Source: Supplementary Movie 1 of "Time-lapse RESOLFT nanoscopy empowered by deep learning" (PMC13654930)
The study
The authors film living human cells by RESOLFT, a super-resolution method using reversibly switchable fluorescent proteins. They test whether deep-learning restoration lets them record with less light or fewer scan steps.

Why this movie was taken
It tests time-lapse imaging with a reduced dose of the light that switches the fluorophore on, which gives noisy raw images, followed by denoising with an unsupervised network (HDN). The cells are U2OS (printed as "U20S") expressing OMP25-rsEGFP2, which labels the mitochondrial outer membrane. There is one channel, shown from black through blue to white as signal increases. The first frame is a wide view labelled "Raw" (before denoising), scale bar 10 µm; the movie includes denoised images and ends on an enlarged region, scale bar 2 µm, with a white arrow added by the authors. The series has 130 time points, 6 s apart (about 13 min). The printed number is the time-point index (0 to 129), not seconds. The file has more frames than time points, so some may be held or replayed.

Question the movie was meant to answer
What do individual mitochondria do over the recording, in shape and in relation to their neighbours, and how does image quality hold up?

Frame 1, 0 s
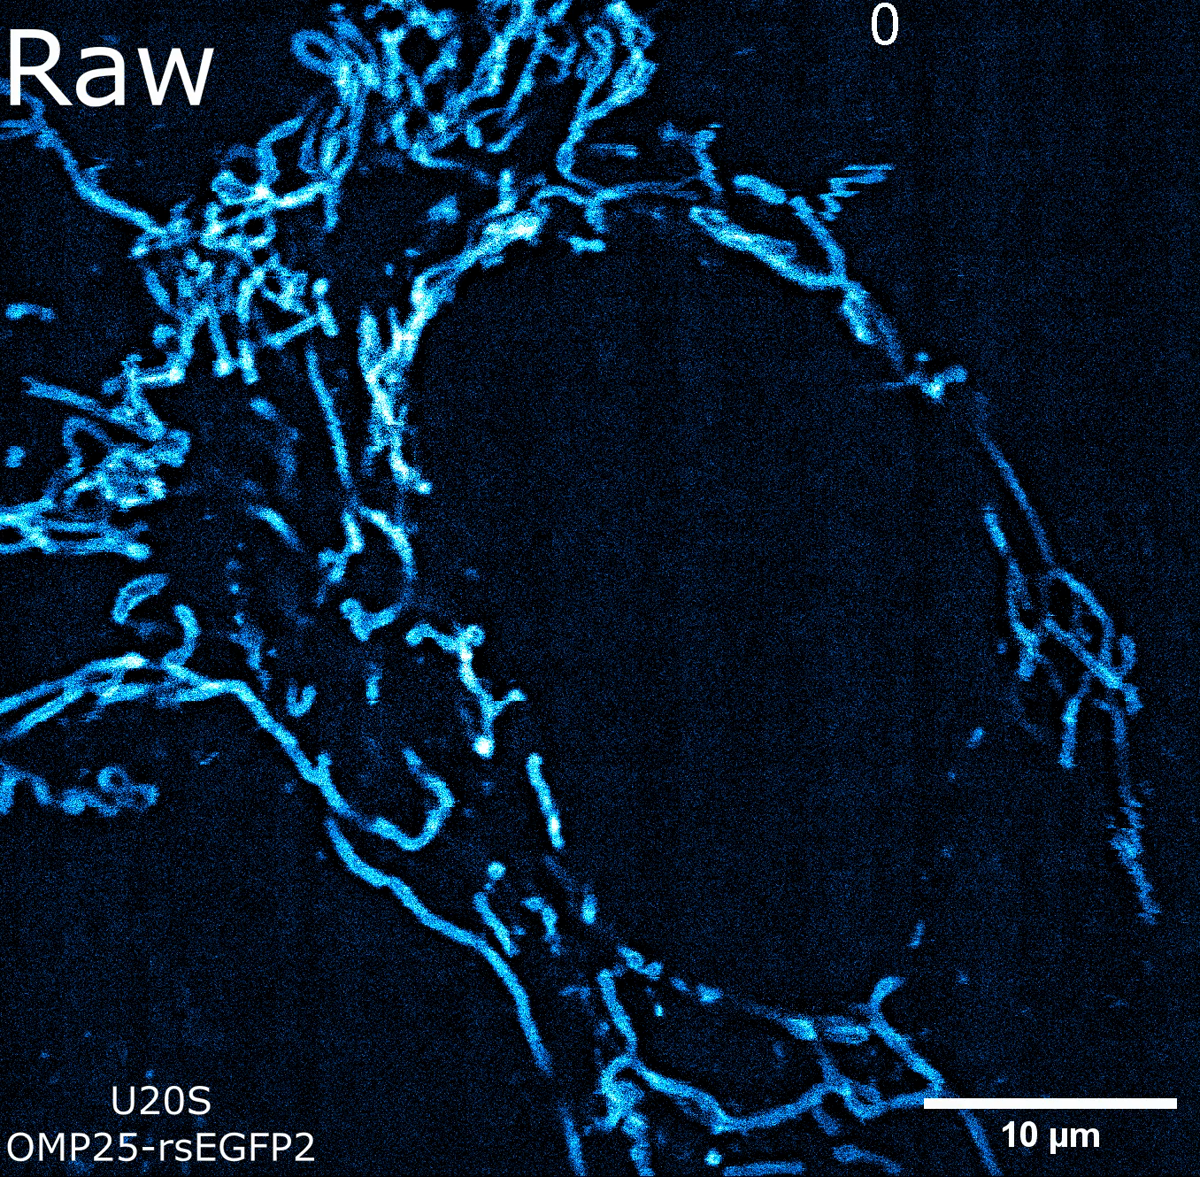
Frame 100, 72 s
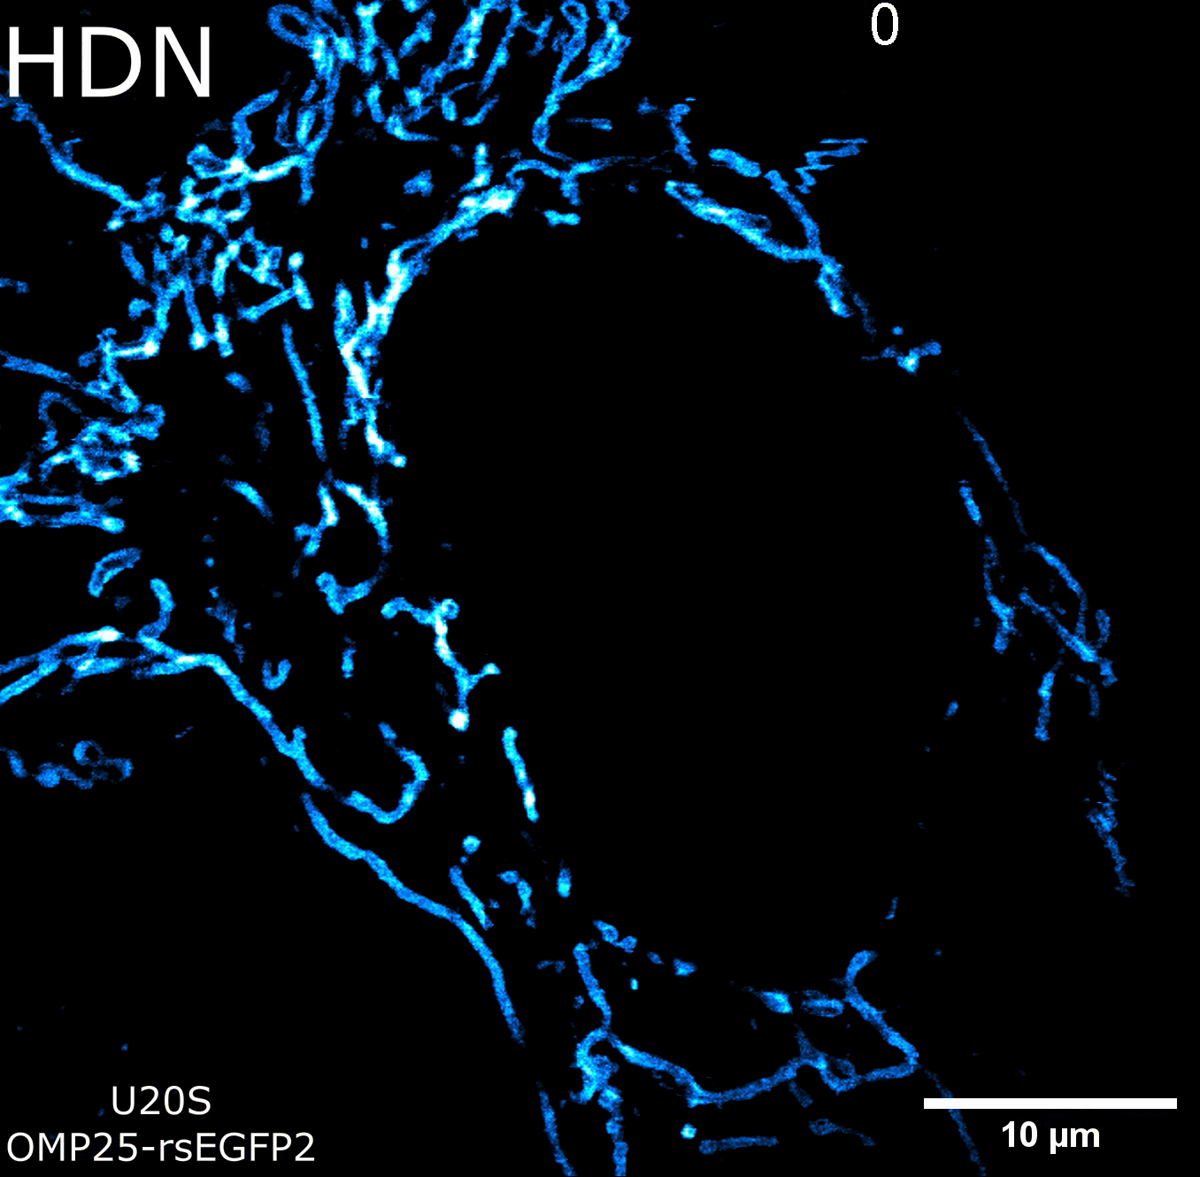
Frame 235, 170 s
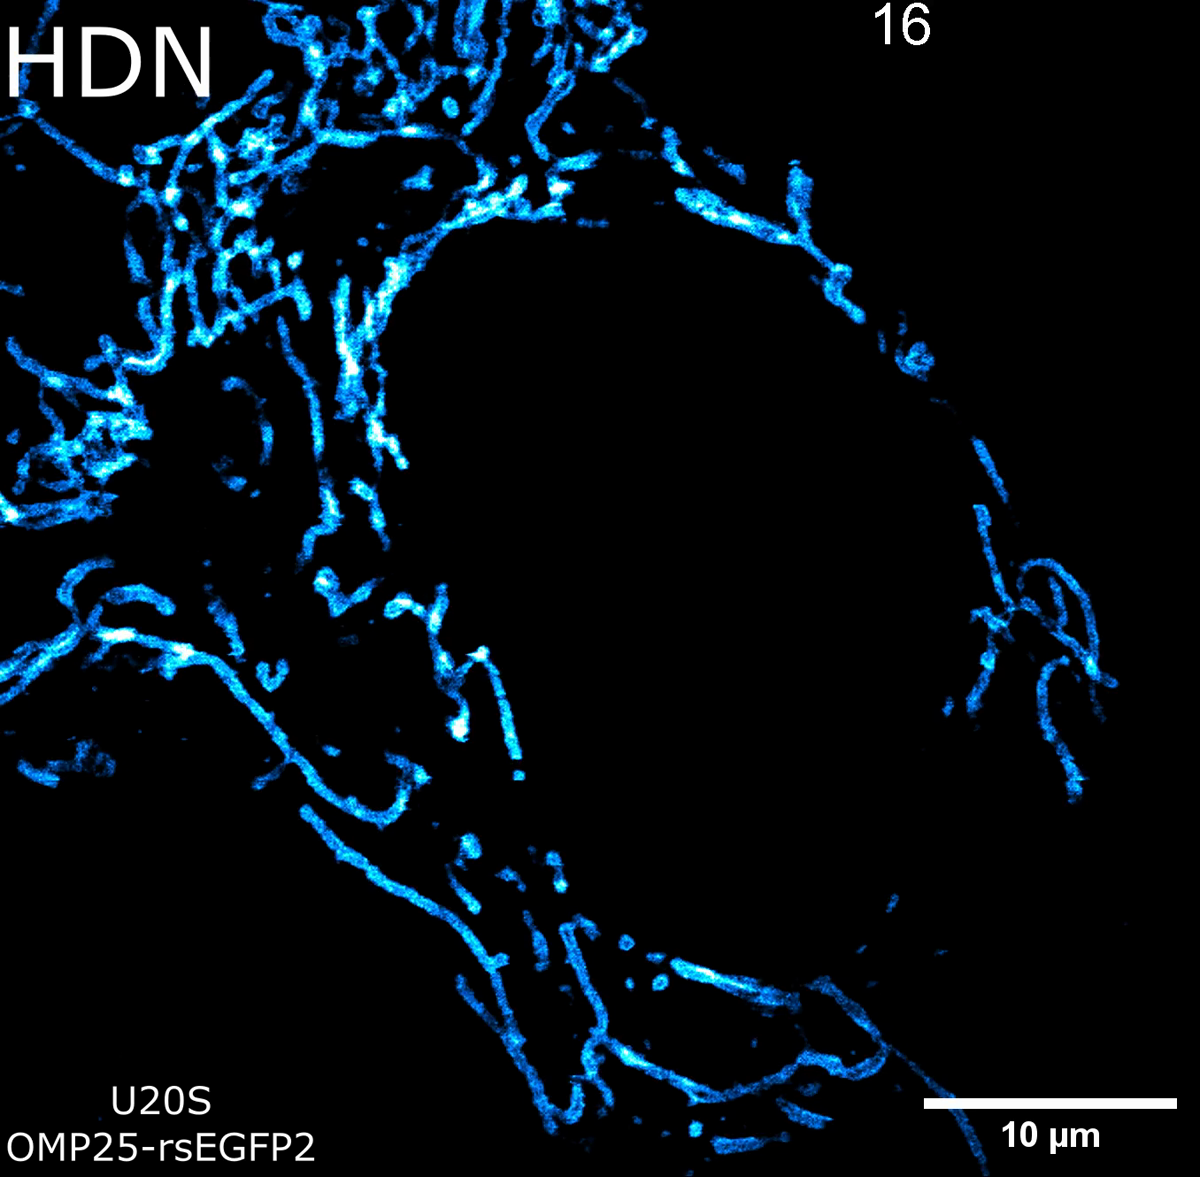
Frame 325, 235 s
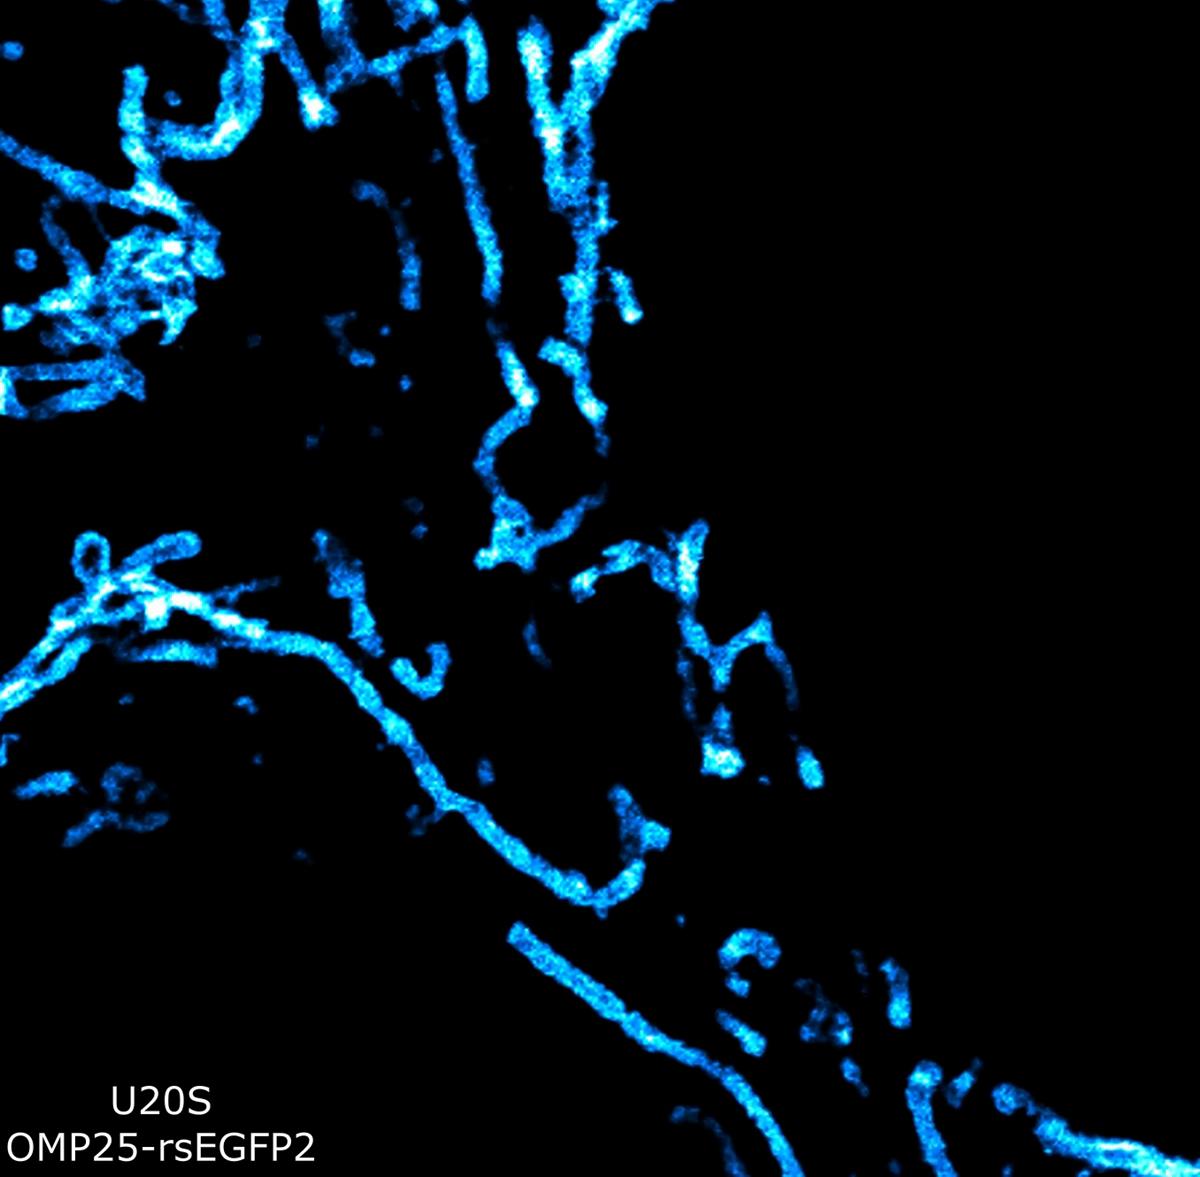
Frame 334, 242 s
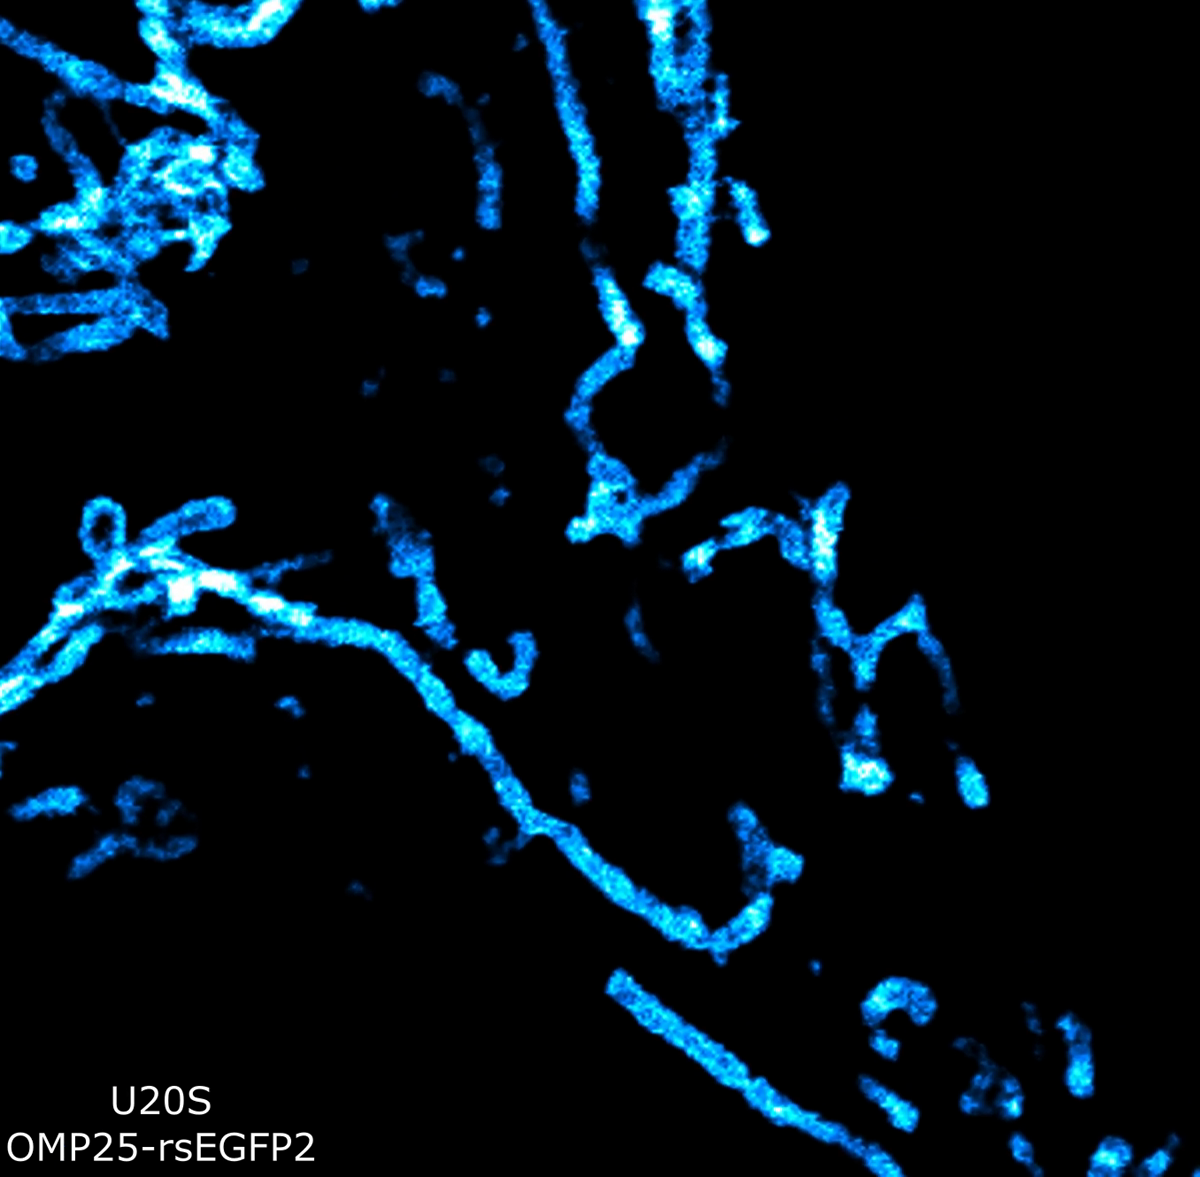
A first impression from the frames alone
One small mitochondrion touches its neighbour repeatedly for 13 min but never visibly joins it. Seen: this organelle is a separate U at time point 0 and a separate short rod at 129. Its contour stays roughly 2 µm (my rough estimate) while it opens from U to V to nearly straight. It meets the branched mitochondrion's lower arm around 38-39, 75-76, 105-107 and 112-124, and each bridge is lost. Over the same period nearby tubules form bridges that fill to tubule width. Known: mitochondria with low membrane potential, or with processed OPA1, fuse poorly at the inner membrane. Inference: this may be a fusion-incompetent organelle, or one making only transient outer-membrane contacts, so the interesting quantity is contacts per lasting fusion for each organelle. Chance proximity or a small depth offset is the ordinary alternative.

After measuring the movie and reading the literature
Small mitochondrion briefly and repeatedly bridges its neighbour
One small mitochondrion in one living human cell links up with one neighbour several times over about seven minutes and comes apart each time, once through a bridge as wide as the comparison join when that first formed; the authors already show that clearest contact, and the film cannot tell whether the organelle is unable to fuse.

The tests that the proposed mechanism needs cannot be run: the film has no membrane potential, OPA1, matrix-exchange or depth readout, and no zoomed raw frames at these times. What follows concerns one organelle, one partner and one cell.

The small U-shaped mitochondrion is separate from its branched neighbour at the first and last time points. Its apparent length falls from about 2.5 to 1.6 µm and recovers, and its far end fades, so it probably tilts partly out of the plane (the tilt is inferred).

I measured the narrowest part of any continuous path between the two. A bridge is present at 8 of 99 time points with a strict threshold and 15 of 99 with a lenient one, in six or seven runs, so the exact number of contacts is a matter of threshold. The proposed contact at 38-39 has no measurable bridge. A narrow one appears at 75-76. At 105-106 the two become one continuous tubule, 224-258 nm at its neck; it thins at 107 and is gone at 108. From 112 to 124 the gap closes and opens intermittently.

'Never visibly joins' therefore fails. The horizontal bridge used as the example of a real join measures 271 nm when first connected. It later widens, constricts and breaks after about four minutes. The seen difference is duration.

Late images are softer, which could fake bridges. Blurring 81 earlier time points to the softness of t116-121 created no new bridges, and stronger blur created one or two where the gap was already almost closed. Plain softness is thus not enough, although denoiser behaviour at low signal is untested. Late on, the arm itself is sometimes too dim to trace, and most late points tested show an open gap.

The simplest account is transient contact, possibly brief outer-membrane fusion and release. Docking, brief fusion and slight depth separation cannot be told apart here.

The authors already noticed the main event. Supplementary Fig. S6b circles this pair at 10'30"-10'48", shows separation at 10'54" and calls it a quick contact; the movie legend speaks of multiple back-and-forth contacts. The earlier and later contacts are not listed. No other movie can test recurrence. Transient fusion then fission is described in PMC3359327, and contiguous mitochondria that do not mix matrix protein in PMC3981180. What remains is a small addition to an observation already in the paper. Matrix photoactivation with a potential dye in three dimensions would decide.

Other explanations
1. Depth offset: some bridges are overlap or close apposition. For: apparent length changes by about a third and the far end fades. Against: 224-258 nm necks at t105-106 in sharp images. Deciding test, a volume series, does not exist for this cell. Likely for t38-39 and part of t112-124; about 15% as the whole account.
2. Fusion-incompetent organelle (low potential or processed OPA1). For: no lasting join seen. Against: 1 organelle and 1 partner; a connection as wide as the comparison bridge at its first frame; that bridge also broke. Needs potential, OPA1 and matrix-exchange readouts, none recorded. About 7%.
3. Denoiser or scan-motion artefact. For: images are HDN output; signal is low late; movie 3 shows motion artefacts. Against: the t105-106 bridge spans two scans and thins in a third; plain blur does not create bridges. HDN behaviour at low signal was not tested, as zoomed raw frames are absent. About 3% as the whole account.

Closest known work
Nearest opened: PMC13654930 (source; passages, S6, S16, MOESM2 opened): same pair, same main contact. Left as new: earlier and later weaker contacts, neck widths and a threshold-dependent count for one pair; no mechanism.
PMC3359327 (passages opened): fusion followed by fission ('kiss and run') and other sequences in HeLa and MEF cells with 3D reconstruction, including a mitochondrion isolated over the whole observation. Same behaviour, many organelles, lower resolution.
PMC3981180 (passages opened): contiguous mitochondria equilibrate potential through proposed OPA1-dependent pores without mixing matrix protein; no imaging of repeated outer-membrane contacts.
PMC9437119 (passages opened): lysosomal tethers; cites Wong 2019b for Drp1-driven inter-mitochondrial untethering. That paper (PMC6726396) is probably nearer but could not be opened.
PMC2234339 and PMC2760867 could not be opened; leads from memory only.

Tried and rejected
Replayed frames: rejected for t31-129. 'Never joins': rejected at t105-106. Early contact at t38-39: no measurable neck. Late bridges as plain softening: tested by blurring 81 earlier time points, not supported. Parallel tubule as a control: weak because it is farther away. The watershed tracker lost the U at t106 because the objects merged, and leaks from about t117, so necks were measured separately with the authors' arrow masked. Not run: chance-encounter model and scores for other small mitochondria (one pair gives too few events). Cannot be run: raw-image check, depth, potential, matrix exchange.

